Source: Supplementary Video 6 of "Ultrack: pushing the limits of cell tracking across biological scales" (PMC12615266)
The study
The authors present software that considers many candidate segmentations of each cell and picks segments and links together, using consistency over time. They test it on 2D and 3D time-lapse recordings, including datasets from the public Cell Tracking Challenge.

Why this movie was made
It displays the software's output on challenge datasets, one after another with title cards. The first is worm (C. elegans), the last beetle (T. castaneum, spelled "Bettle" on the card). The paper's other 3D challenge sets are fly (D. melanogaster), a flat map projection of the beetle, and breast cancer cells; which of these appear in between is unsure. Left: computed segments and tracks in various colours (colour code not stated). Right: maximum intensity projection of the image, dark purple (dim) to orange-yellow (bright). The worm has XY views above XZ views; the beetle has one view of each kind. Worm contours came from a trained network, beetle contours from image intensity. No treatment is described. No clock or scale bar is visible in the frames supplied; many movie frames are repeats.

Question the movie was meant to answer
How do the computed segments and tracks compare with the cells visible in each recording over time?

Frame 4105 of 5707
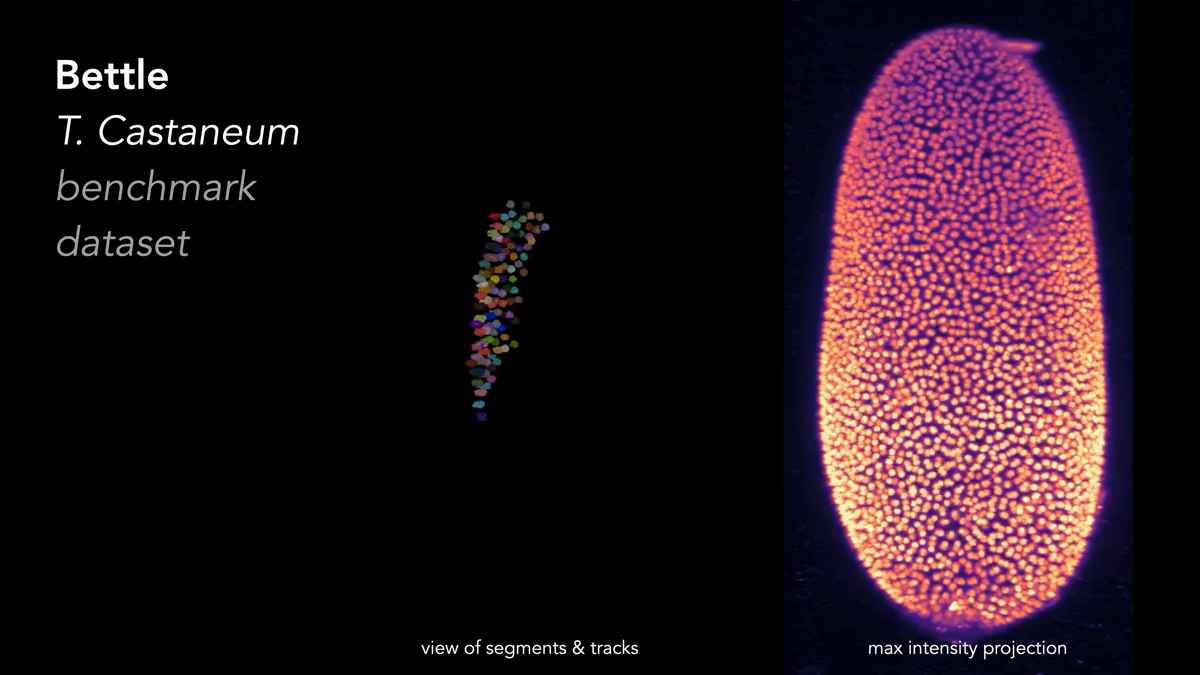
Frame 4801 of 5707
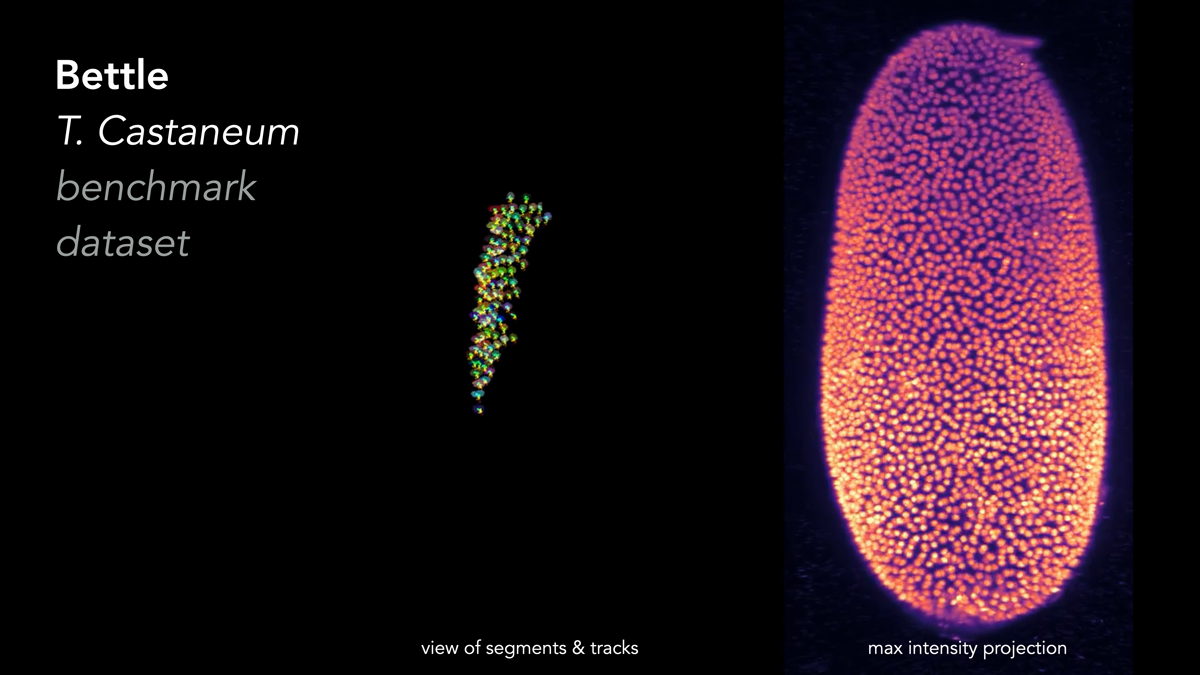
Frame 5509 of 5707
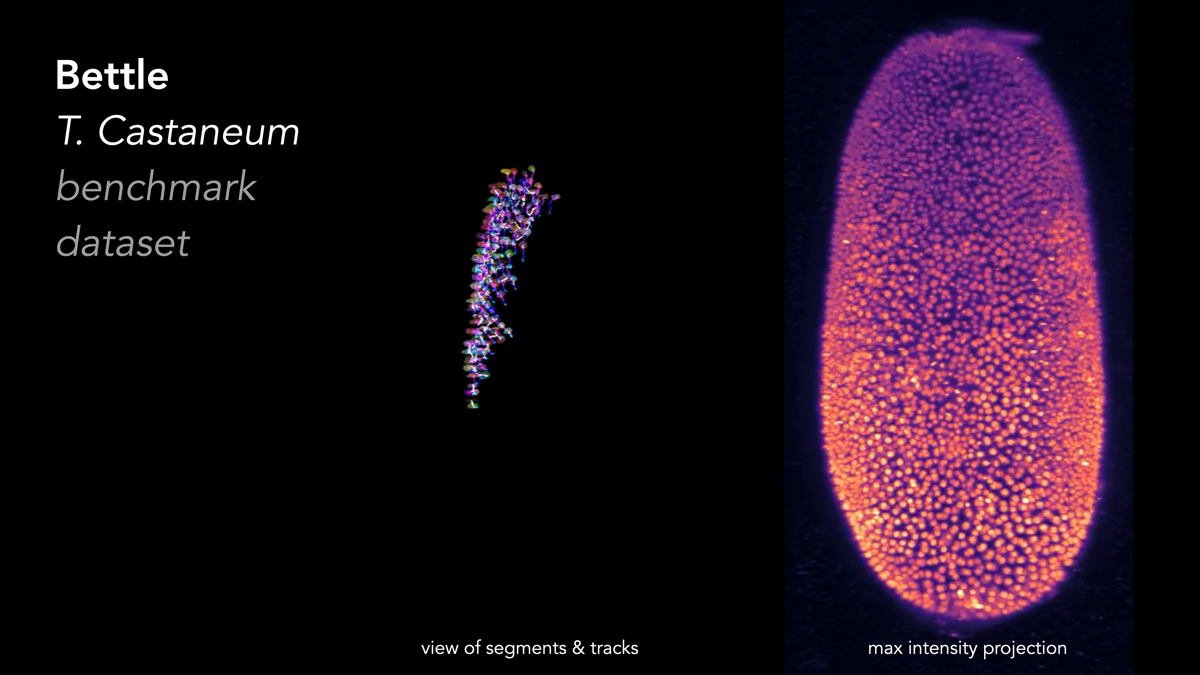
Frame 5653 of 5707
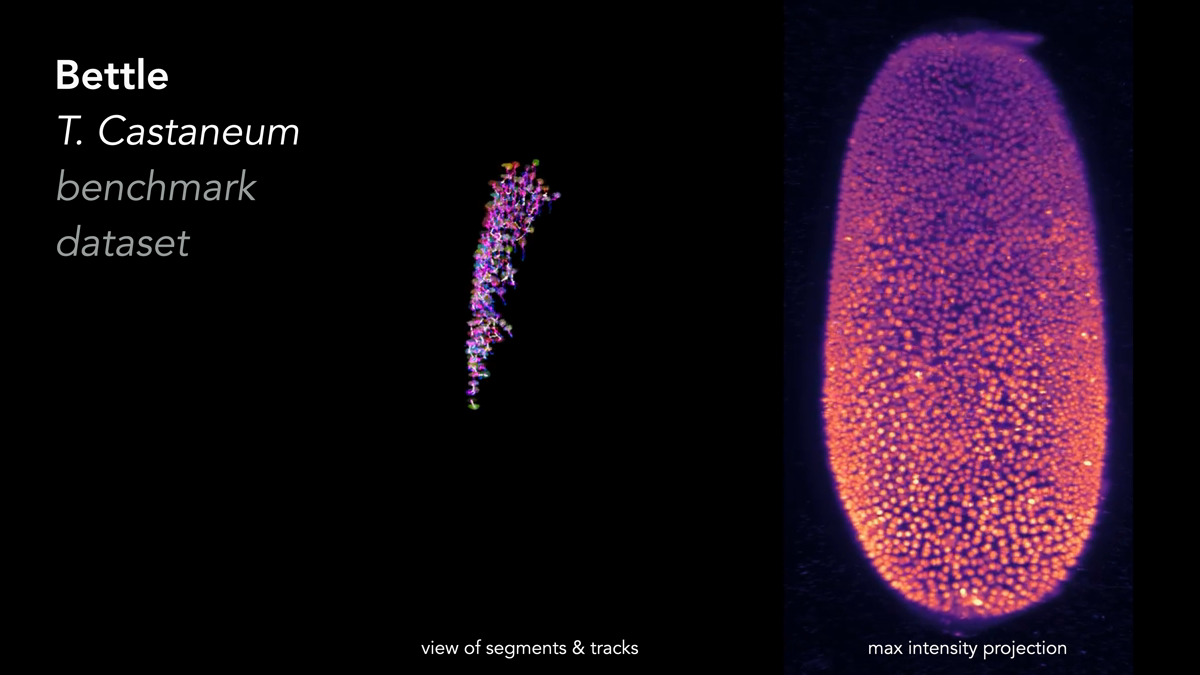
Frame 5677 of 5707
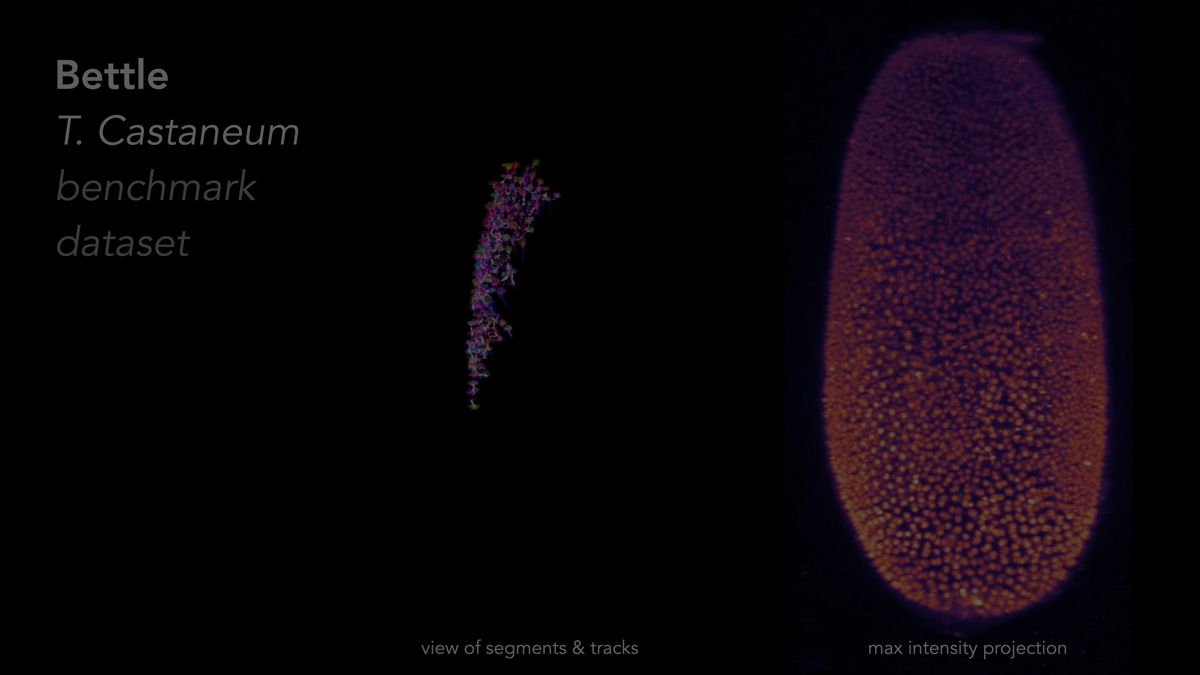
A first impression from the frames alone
Many mitotic bars lie across the egg's long axis, so divisions may be oriented along it. The frames show many short bright bars during the wave. In the stills they often lie crosswise to the long axis, especially along the early-dividing flank. If they are metaphase plates, their spindles point along the egg. Daughters would then be placed pole to pole while the same tissue stretches toward the dimmer pole and the followed band lengthens. Foreshortening at a curved flank should narrow objects crosswise, so it would not readily produce this bias. That the divisions help elongate the tissue, or that tissue tension aligns the spindles, is inference. The notes report bars and stretching but never link them through orientation.

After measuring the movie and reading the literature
Crosswise mitotic bars may reflect directional image blur
In one beetle embryo recording most bright bar-like nuclei lie across the egg, but small objects look smeared in that same direction, and simulated bars at random angles come out similarly lopsided, so oriented division is not established.

During the late beetle section, as the embryo begins to gastrulate, short bright bars appear among round nuclei and look like chromosomes lined up at metaphase. The first reader saw that they often lie across the egg, which would place daughters along it.

The test this idea needs most gave no support: daughter pairs followed 11 of 190 central bars, no more than at offset positions (13.1) or before the bar (23). A division template also scored equally forwards and backwards in time. Daughter directions cannot be read from this movie with these methods.

The observation itself holds in this one recording. Bars are visible at mid-egg and on both flanks, and detections rise several-fold in the wave. Among central bars followed for two or three timepoints, 85 of 147 lie within 30 degrees of crosswise and 6 within 30 degrees of the long axis. Supplementary Video 5, perhaps the same or a related recording, leans the same way.

But small objects are not equally sharp in both directions. Before the wave, small spots at mid-egg have about 2 px2 more variance across the egg than along it. I drew plates at random angles into real pre-wave frames. Without extra blur, the detector returned nearly flat angles; with 2 px2, only 5 of 252 recovered plates were lengthwise, and with 1 px2, 65 of 415. The real centre, 6 of 147, lies between. A crosswise plate survives such blur as a bar; a lengthwise one becomes a dot. Blur of this size is therefore sufficient, which is not the same as shown to be the cause.

Its optical origin is inferred. The probable source laboratory fused three views 120 degrees apart with coarse z-steps, and another Tribolium dataset measured residual directional blur with beads. Several measurements go against blur. Large central nuclei show only 0.55-0.81 px2, and 0.6 px2 leaves 143 of 535 plates lengthwise. Video 5 shows the bias with a small overall elongation, and my injection test there returned nothing. The simulation used one plate size. A few bars seem to be followed by spots above and below. On the flanks, pre-wave nuclei are themselves crosswise-elongated, though large ones in the wave are not.

I put blur and selection at about 55% and real alignment at 38%. The source paper uses these data only as a tracking benchmark. I found no report at this Tribolium stage. The nearest opened paper cites no obvious orientation in elongating germbands; oriented early divisions are well measured in Drosophila. Raw 3D data, with daughter vectors and a bead-derived blur correction, would decide. Any role in stretching tissue is untested.

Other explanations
1) Genuine spindle alignment along the egg (about 38%). For: bright, thin, persistent bars at mid-egg where foreshortening is small; large nuclei too round for a large blur; a few bars, such as track 6, seem to be followed by spots above and below (by eye, not counted); same direction in the flattened map. Against: blur of 1-2 px2 reproduces the bias; daughter pairs not above control. 2) Flank geometry alone (about 5%). For: pre-wave flank nuclei are crosswise-elongated, +6.83 px2, so curvature need not narrow objects crosswise. Against: the centre also shows the bias; wave-time large flank nuclei show -0.36 (n=127). 3) Detections are mostly not mitoses (small). Against: they rise several-fold in the wave and metaphase plates are reported at the onset of Tribolium gastrulation. For: 524 of 870 tracks last one timepoint. 4) Divisions help elongate the tissue, or tension aligns spindles: untested here.

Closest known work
Nearest: PMC5633189 (opened, passages): Tribolium axial elongation; cites earlier TOPRO-3 work with no obvious mitotic orientation in Tribolium, unlike Thamnocephalus, where 85-90% of divisions lie along the axis. Different stage (elongating germband). PMC11165716 (opened, passages): Drosophila first post-gastrulation divisions oriented by stress and AP patterning; same kind of claim, properly measured, other species. PMC13569860 (opened, passages): Tribolium gastrulation light-sheet data; metaphase plates and residual directional blur; no orientation analysis in the passages read. PMC7645651 (opened, passages): Tribolium serosa spreads without division; contrasts with tension-oriented divisions in fish. PMC6794076 (opened, passages): Tribolium Fog; no orientation in passages read. PMC6047830 (opened, passages): Tribolium germband extends mainly by intercalation; cites oriented divisions in the fly. PMC9262390 (abstract only): planar polarised divisions in Drosophila head mitotic domains. Left as new, if real: orientation in the Tribolium gastrulation-stage mitotic wave.

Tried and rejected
Inferno colour inversion was wrong; replaced by magma luminance. Bar-then-pair matched filter: equal counts forwards and backwards in time, uninformative. Time-aligned averages showed no daughter lobes. Off-egg specks are crosswise-biased (cos2 0.38) but striped background noise dominates, so not used as beads. Compact condensed central spots: 39 of 49 later pairs lie within 30 degrees of crosswise, which could be hidden lengthwise plates, but 30 of 37 earlier pairs do too, so not evidence. Faint injection recovered 1-11 of 420 at the centre. Video 5 injection returned nothing. Brightness flickers between timepoints, so counts over time are approximate.

